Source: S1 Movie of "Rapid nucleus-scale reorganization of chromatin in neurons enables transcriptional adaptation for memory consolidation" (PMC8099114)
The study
The authors image fluorescently tagged histones in mouse neurons, in culture, in brain slices and in the living auditory cortex, and ask whether the arrangement of chromatin across the nucleus is related to neuronal activity and behavioural experience.

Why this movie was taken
It belongs to the first culture experiments. Primary cortical neurons from newborn C57BL6J mice, 14-16 days in culture, express histone H2B fused to mCherry from a viral vector, so brightness (grey) reports chromatin; regions with little or no chromatin, such as the nucleolus, are dark. Top: one nucleus in standard medium (Control). Bottom: another nucleus given a drug cocktail (bicuculline, noradrenaline, carbachol, dopamine, serotonin, ascorbic acid) meant to drive neuronal activity, added at time 0. Right: each nucleus's Granularity Index, drawn as time advances; it is normalised to time 0, and larger values mean a more uneven signal. Spinning-disk confocal, one image every 10 min, clock from -10 to 120 min. Scale bar length not stated for the movie.

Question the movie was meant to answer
Does the distribution of labelled chromatin within a nucleus differ over time between standard medium and the cocktail, and if so, when and how?

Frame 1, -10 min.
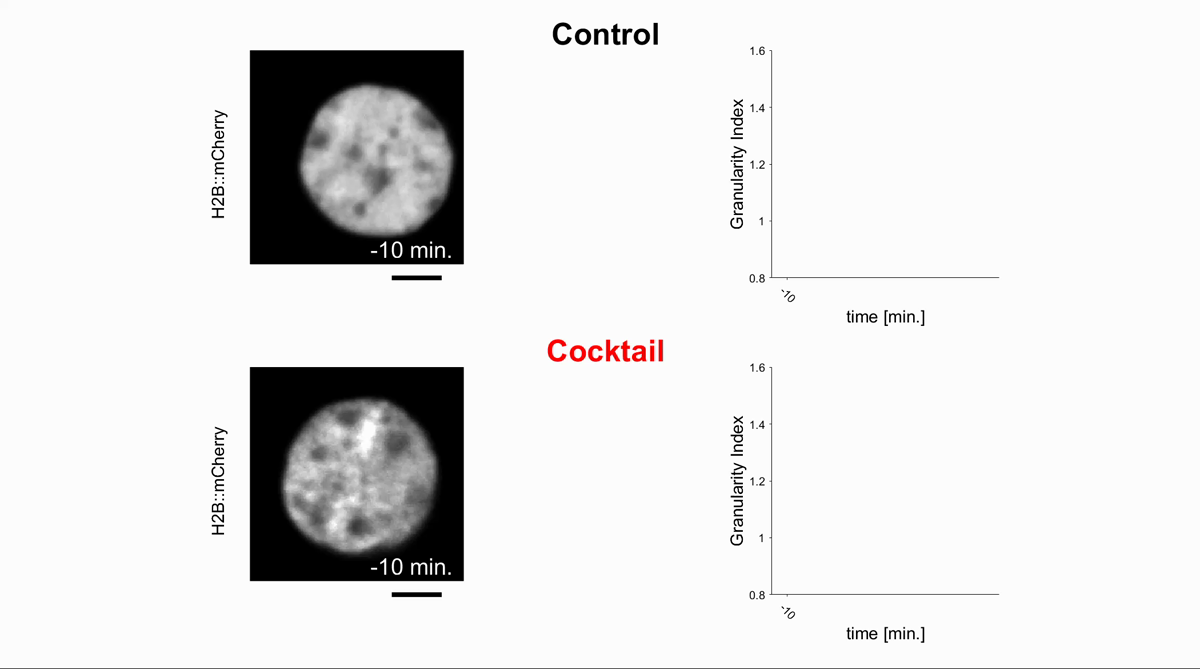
Each of these two cortical neurons has left the cell cycle, so its interphase chromatin will not be reorganised by mitosis, and any rearrangement must come from within the working nucleus. The DNA wraps around histones, including tagged H2B, so the mCherry signal maps chromatin density: compact chromatin is bright, open chromatin dimmer, and nucleoli and other chromatin-poor compartments dark. In other neuronal studies, synaptic activity raises calcium and drives kinase signalling to the nucleus, switching on immediate-early genes within minutes. The cocktail should engage such pathways, because bicuculline blocks GABA-A inhibition while the neuromodulators act on their receptors; ascorbic acid probably protects the catecholamines from oxidation. The test is whether chromatin distribution changes along with that drive.

Both neurons are still at baseline, before any drug. The control nucleus holds its chromatin fairly evenly, interrupted by several dark pockets, the larger of which are probably nucleoli. The nucleus destined for cocktail is already more uneven, with dense bright patches, one elongated, between dark pockets. That difference therefore cannot be a drug effect, and may reflect cell type, prior activity or the optical plane. Normalising each index to its own time 0 makes within-nucleus change the meaningful comparison; no index values are plotted yet.

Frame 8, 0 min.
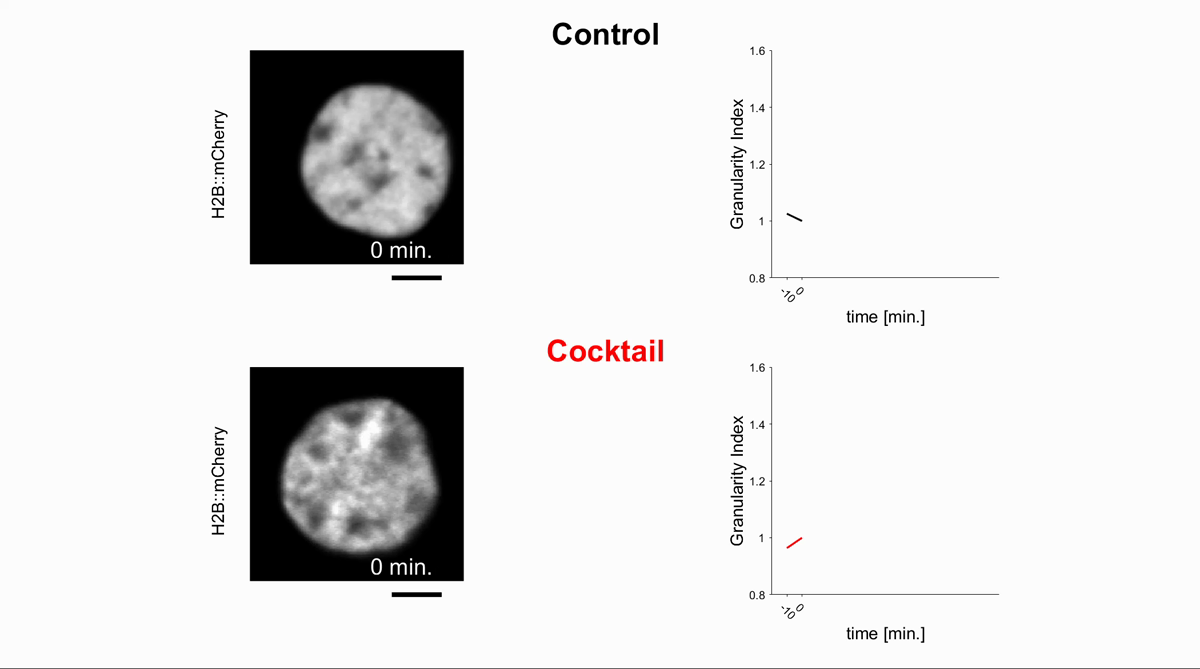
Both neurons reshuffle chromatin modestly without any drug effect having had time to develop, so this interval shows how much an interphase nucleus varies by itself. In the control nucleus, the pockets near the centre now form a looser cluster around a brighter spot, the small one below them has faded, and one near the edge has become clearer. The nucleus assigned to cocktail keeps its dense elongated patch and main dark pockets, while the finer texture between them shifts and its outline becomes slightly more angular.

Chromatin fibres constantly jiggle, and cytoskeletal forces can deform or turn the nucleus, which probably explains much of this; a small rotation or focus shift would also bring different pockets into the optical section.

The indices drift in opposite directions, control from about 1.03 and cocktail from about 0.97, both reaching 1 by definition. A later change of only 3-4% would therefore be hard to credit to the drugs.

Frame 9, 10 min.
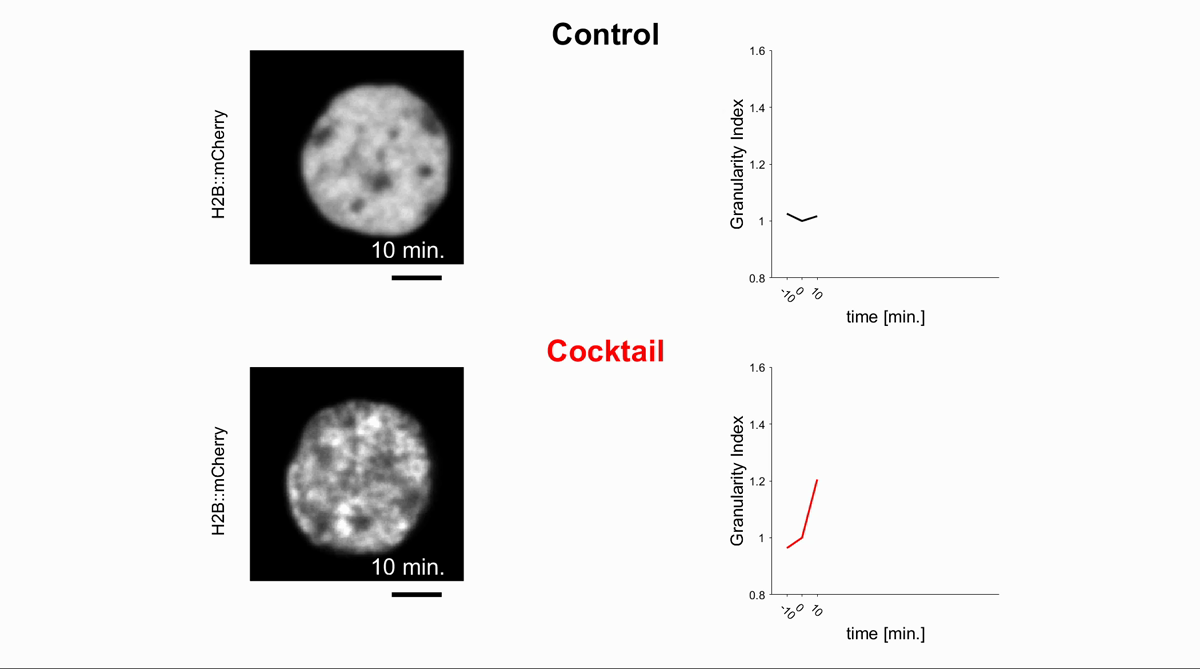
Within ten minutes of the cocktail, the treated neuron gathers its chromatin into many small clumps separated by thinner channels. The clumps are not yet much denser than their surroundings: fine-scale unevenness rises by about 40%, while the overall spread of H2B brightness rises only by about a tenth. The long dense patch shortens to about 60% of its length, either broken up in part or partly out of the optical section, and dense chromatin appears along parts of the nuclear edge. The nuclear section shrinks by about 7%, mostly in width, while the control does not. The treated index jumps to about 1.2, far beyond the earlier 3-4% drift; the control reaches only about 1.02 as its pockets sharpen.

In other cells about 40% of H2B turns over with a half time near two hours (PMC2903487), so chromatin itself probably moved and compacted, rather than tagged histones swapping places. The speed favours signals or forces acting on existing chromatin: calcium entry and kinases, actomyosin, or a fall in ATP, which in HeLa cells compacts chromatin reversibly within 10 minutes (PMC3694102). Newly made proteins are unlikely to have contributed much yet.

Adding the drugs may also have changed osmolarity, which could shrink the nucleus. A focal shift could contribute, but the new texture spans the whole section.

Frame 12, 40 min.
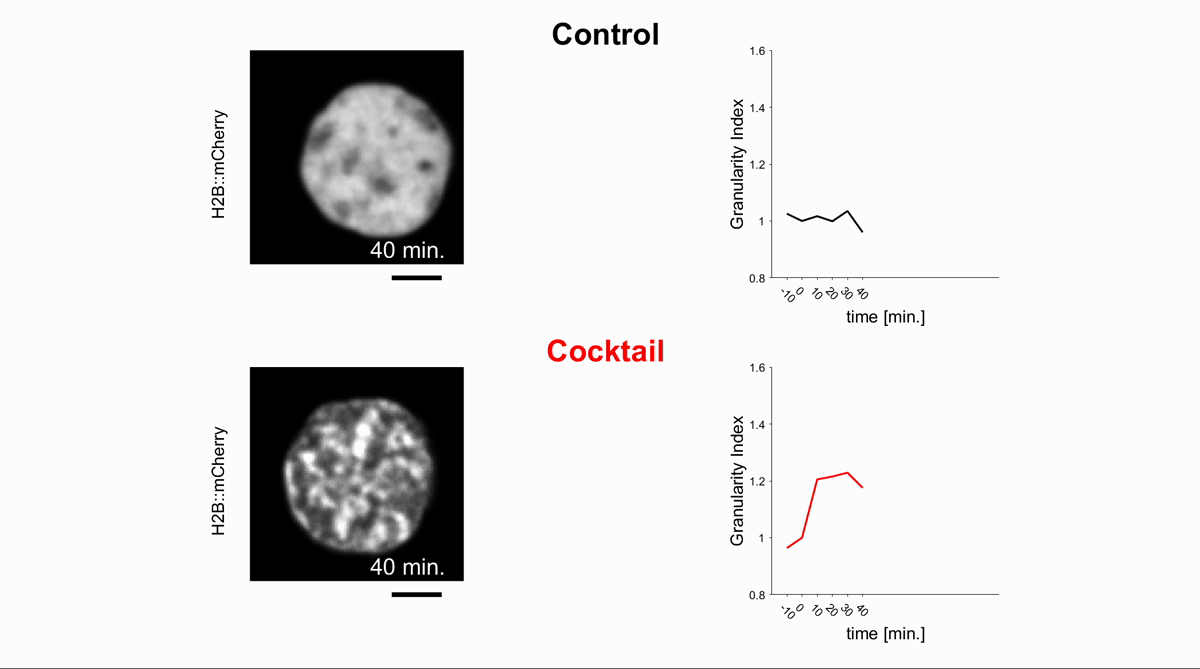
The treated neuron goes on compacting its chromatin, although its index has stopped rising. The faint clumps become dense strands and blocks with clear chromatin-poor spaces between them: the spread of H2B brightness relative to its mean climbs from about 0.26 at 10 minutes to 0.34 at 20 and 0.37 at 40, and bright chromatin lines parts of the nuclear edge by 30. The index stays near 1.2, so it evidently captures the first break-up into clumps more than their later deepening. The clumps neither become fewer nor clearly lie farther apart, so chromatin is probably being drawn from the spaces into existing domains rather than those domains fusing. Whether the cleared spaces favour transcription cannot be told from H2B alone.

The long dense patch regains its full length by 20 minutes, so part of it had probably tilted or moved out of the optical section; it may be chromatin lining a nuclear fold.

The treated nucleus recovers about half of its lost area by 40 minutes while its chromatin keeps compacting. That separation argues against simple osmotic shrinkage as the cause. The control's pockets merely shift and fade, its index falling to about 0.96; the treated nucleus's late dip to about 1.18 is similarly small, so it is not yet recovery.

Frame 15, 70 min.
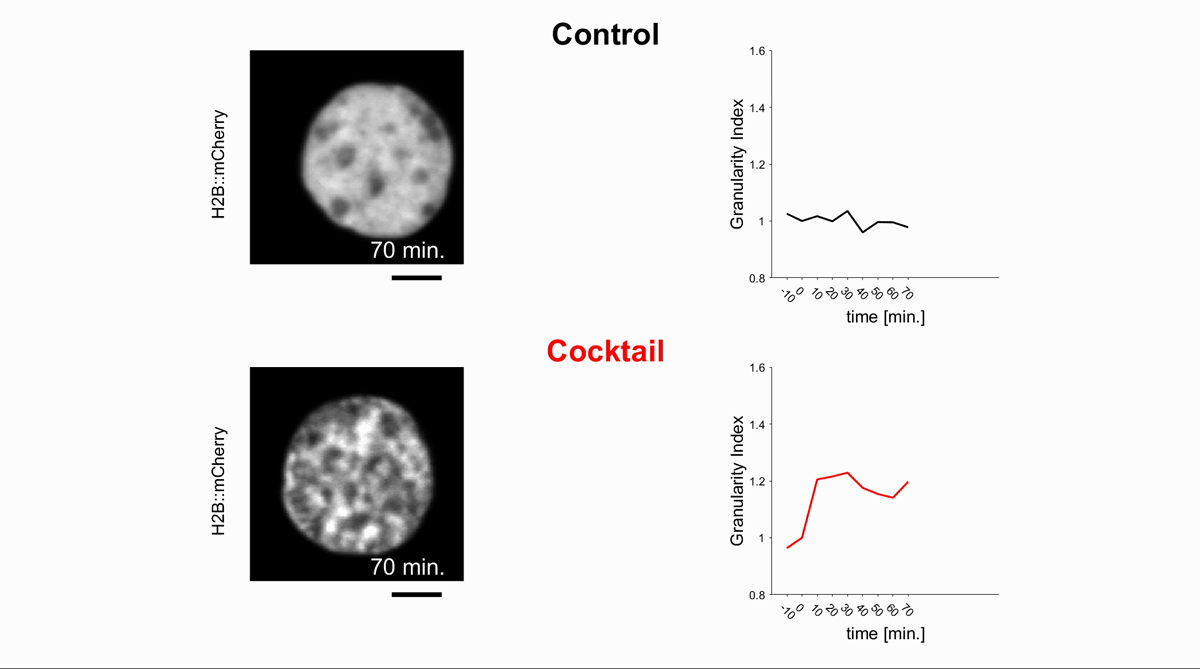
The treated neuron holds its chromatin at its most strongly compacted until about 60 minutes, then begins to loosen it within the last ten. The spread of H2B brightness stays near 0.37-0.38 at 50 and 60 minutes and falls to about 0.32 at 70, as sharp strands and blocks blend into a hazier mesh around rounded chromatin-poor pockets. One pocket beside the persistent long patch becomes clear, and the bright lining of the nuclear edge fades. Some compact chromatin is probably loosening, as would happen if calcium, ions or ATP recover or receptors desensitise with the drugs still present; a focus shift could also soften the texture. The nucleus is back to its starting area by 60 minutes, before the chromatin loosens, so nuclear size and compaction are not tightly coupled here.

The index moves differently, declining to about 1.14 by 60 minutes and returning to about 1.2 at 70. Since the clumps lose contrast during that rebound, it is not renewed condensation; the index may be responding to finer or noisier texture.

In the control, a probable nucleolus near the edge becomes distinct by 50 minutes and stays, yet the index remains between 0.98 and 1.0. Pockets entering the section therefore do not by themselves reproduce the treated neuron's rise.

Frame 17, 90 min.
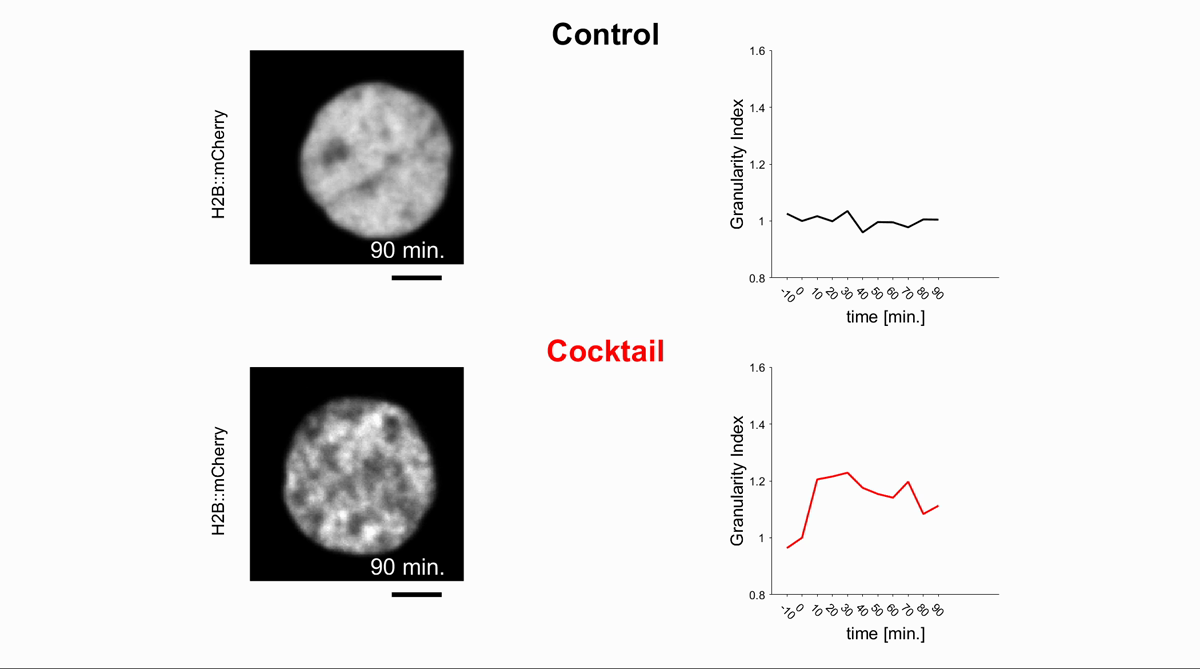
The treated neuron loosens its chromatin quickly now. The spread of H2B brightness falls to about 0.26, close to its pre-drug 0.24, while the index keeps about half of its early rise: it drops to about 1.08 at 80 minutes and sits near 1.11 at 90, so the rise at 70 was a brief fluctuation. Blocks and strands blend into a more continuous mesh, and several chromatin-poor pockets blur or shrink, including those beside the long patch, which itself becomes less distinct. The nucleus does not change size as this happens, having already regained its starting area, so the loosening is not osmotic re-swelling. Waning signalling, ionic or ATP recovery, or relaxing force on the chromatin fit better, though focus drift could soften the texture too.

The control changes its pockets more between 70 and 90 minutes than in the hour before, probably because the nucleus turned or the optical section shifted. Most edge pockets go, one inner pocket becomes a large probable nucleolus, and by 90 minutes a narrow groove runs inward from a notch in the edge, probably an infolding of the nuclear envelope; some central pockets seen earlier may have been sections through it. The index stays near 1.0, so a changed section does not by itself raise granularity.

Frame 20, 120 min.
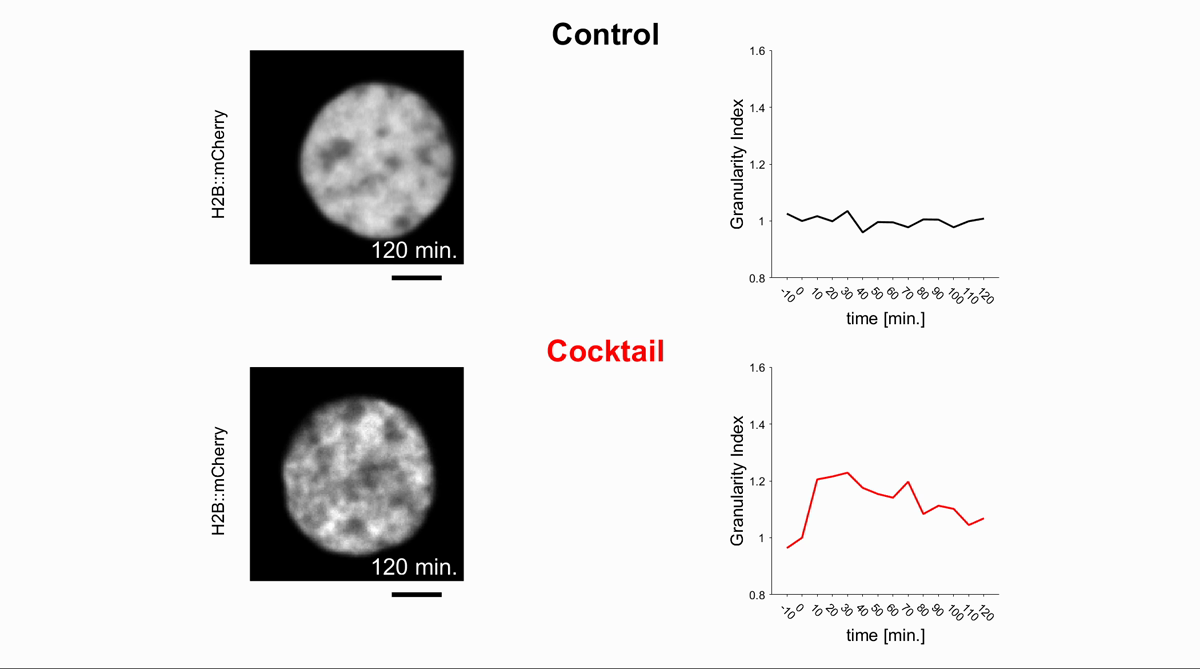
The treated neuron has now relaxed nearly all of its drug-associated chromatin compaction with the drugs presumably still present, so in this cell the response is transient. The spread of H2B brightness is back to its pre-drug level, at about 0.22. Clumps blend into a softer, more even mesh, with central blocks losing contrast by 110 minutes, while a few larger pockets persist near the edge. The index slips from about 1.11 to 1.05, then 1.07, leaving roughly a third of its peak rise, only slightly above baseline variation; some finer texture than before the drugs may remain.

The fast rise and slow decay would fit an initial calcium, ionic or mechanical change followed by receptor desensitisation, homeostatic damping or drug breakdown, though none is measured here. Such loosening, with no loss of nuclear size, argues against pyknosis, the irreversible condensation of a dying cell; gradual focus drift may still contribute.

The control's groove breaks into faint segments and separate pockets while its large probable nucleolus persists. Its index stays within 0.98-1.01, so this nucleus shows no comparable rise; with one nucleus per condition, attributing the difference to neuronal activity needs replicates and activity measurements.

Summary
In these postmitotic neurons, chromatin is continually rearranged within an intact nucleus, and H2B-mCherry reports where it is dense. Before treatment (-10 to 0 min), both nuclei reshuffle modestly and their indices drift 3-4%. By 10 min after cocktail addition, the treated neuron's chromatin has gathered into fine, still low-contrast clumps, its nuclear section is about 7% smaller, and its index reaches about 1.2. From 20 to 60 min the clumps deepen into dense strands and blocks, with dense chromatin along parts of the nuclear edge: the spread of H2B brightness rises from 0.24 before the drugs to 0.37-0.38 at 40-60 min, while the nucleus regains its size. The index peaks earlier, near 1.23 at 30 min. From 60 min the chromatin loosens; by 120 min its contrast is at the pre-drug level and its index about 1.07, after a brief rise at 70 min. The control's pockets and a groove come and go, but its index stays within 0.96-1.04. The cause of the compaction was not measured. Calcium-dependent signalling, ionic or ATP shifts and actomyosin are all possible; simple osmotic shrinkage fits poorly, and focus effects are not excluded.

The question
Yes, for these two nuclei: chromatin becomes more unevenly distributed in cocktail but not in standard medium. The difference appears between 0 and 10 min, is greatest from 10 to 40 min by the index and from 30 to 60 min by contrast, and mostly fades by 120 min. The 10 and 40 min frames show the clumping; the 90 and 120 min frames show loosening, while the control stays near 1. This movie alone has one nucleus per condition, different starting textures, and no vehicle control, activity readout or focal stack. In a companion movie of the same study, five of five cocktail nuclei rise to about 1.26-1.4 and five of five controls do not, so the rise is repeatable; those cocktail nuclei still sit near 1.1-1.2 at 120 min, so the extent of recovery varies. Cocktail given with BDM, a myosin ATPase inhibitor with other possible effects (PMC9359995), produces no rise in five nuclei. That makes handling or the added drugs' osmolarity alone unlikely and suggests a myosin-dependent step. None of this shows that neuronal activity was the cause.

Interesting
1. The treated neuron's chromatin gains contrast from 10 to 50 min while its index barely rises and then declines. Formation of clumps and their later deepening may be separate steps, the first setting the pattern and the second drawing in more chromatin. Clump number and spacing give no clear sign of merging. I am fairly sure of the contrast rise, less of two steps. Faster volumetric imaging with domain-size analysis could test it.

2. The long dense patch shortens to about 60% of its length at 10 min, regains it in the same place by 20 min, and remains recognisable to the end. Large-scale nuclear architecture may survive local compaction, perhaps through anchoring at the lamina or nucleoli. I have low to moderate confidence, because the section may shift. Co-labelled lamin, nucleoli and chromocentres, followed in stacks, would test this.

3. The control nucleus shows a groove from its edge at 90 min, fragmented by 120 min. It may be an envelope infolding; in hippocampal neurons, NMDA-receptor calcium has been linked to such infolding (PMC3403568). Confidence is low: the pockets change abruptly between 60 and 90 min, as rotation or a focal shift would do, and a straight oblique boundary beside the central pocket at -10 and 0 min may be the same fold. Lamin imaging with calcium recording, with and without activity blockade, would distinguish these.

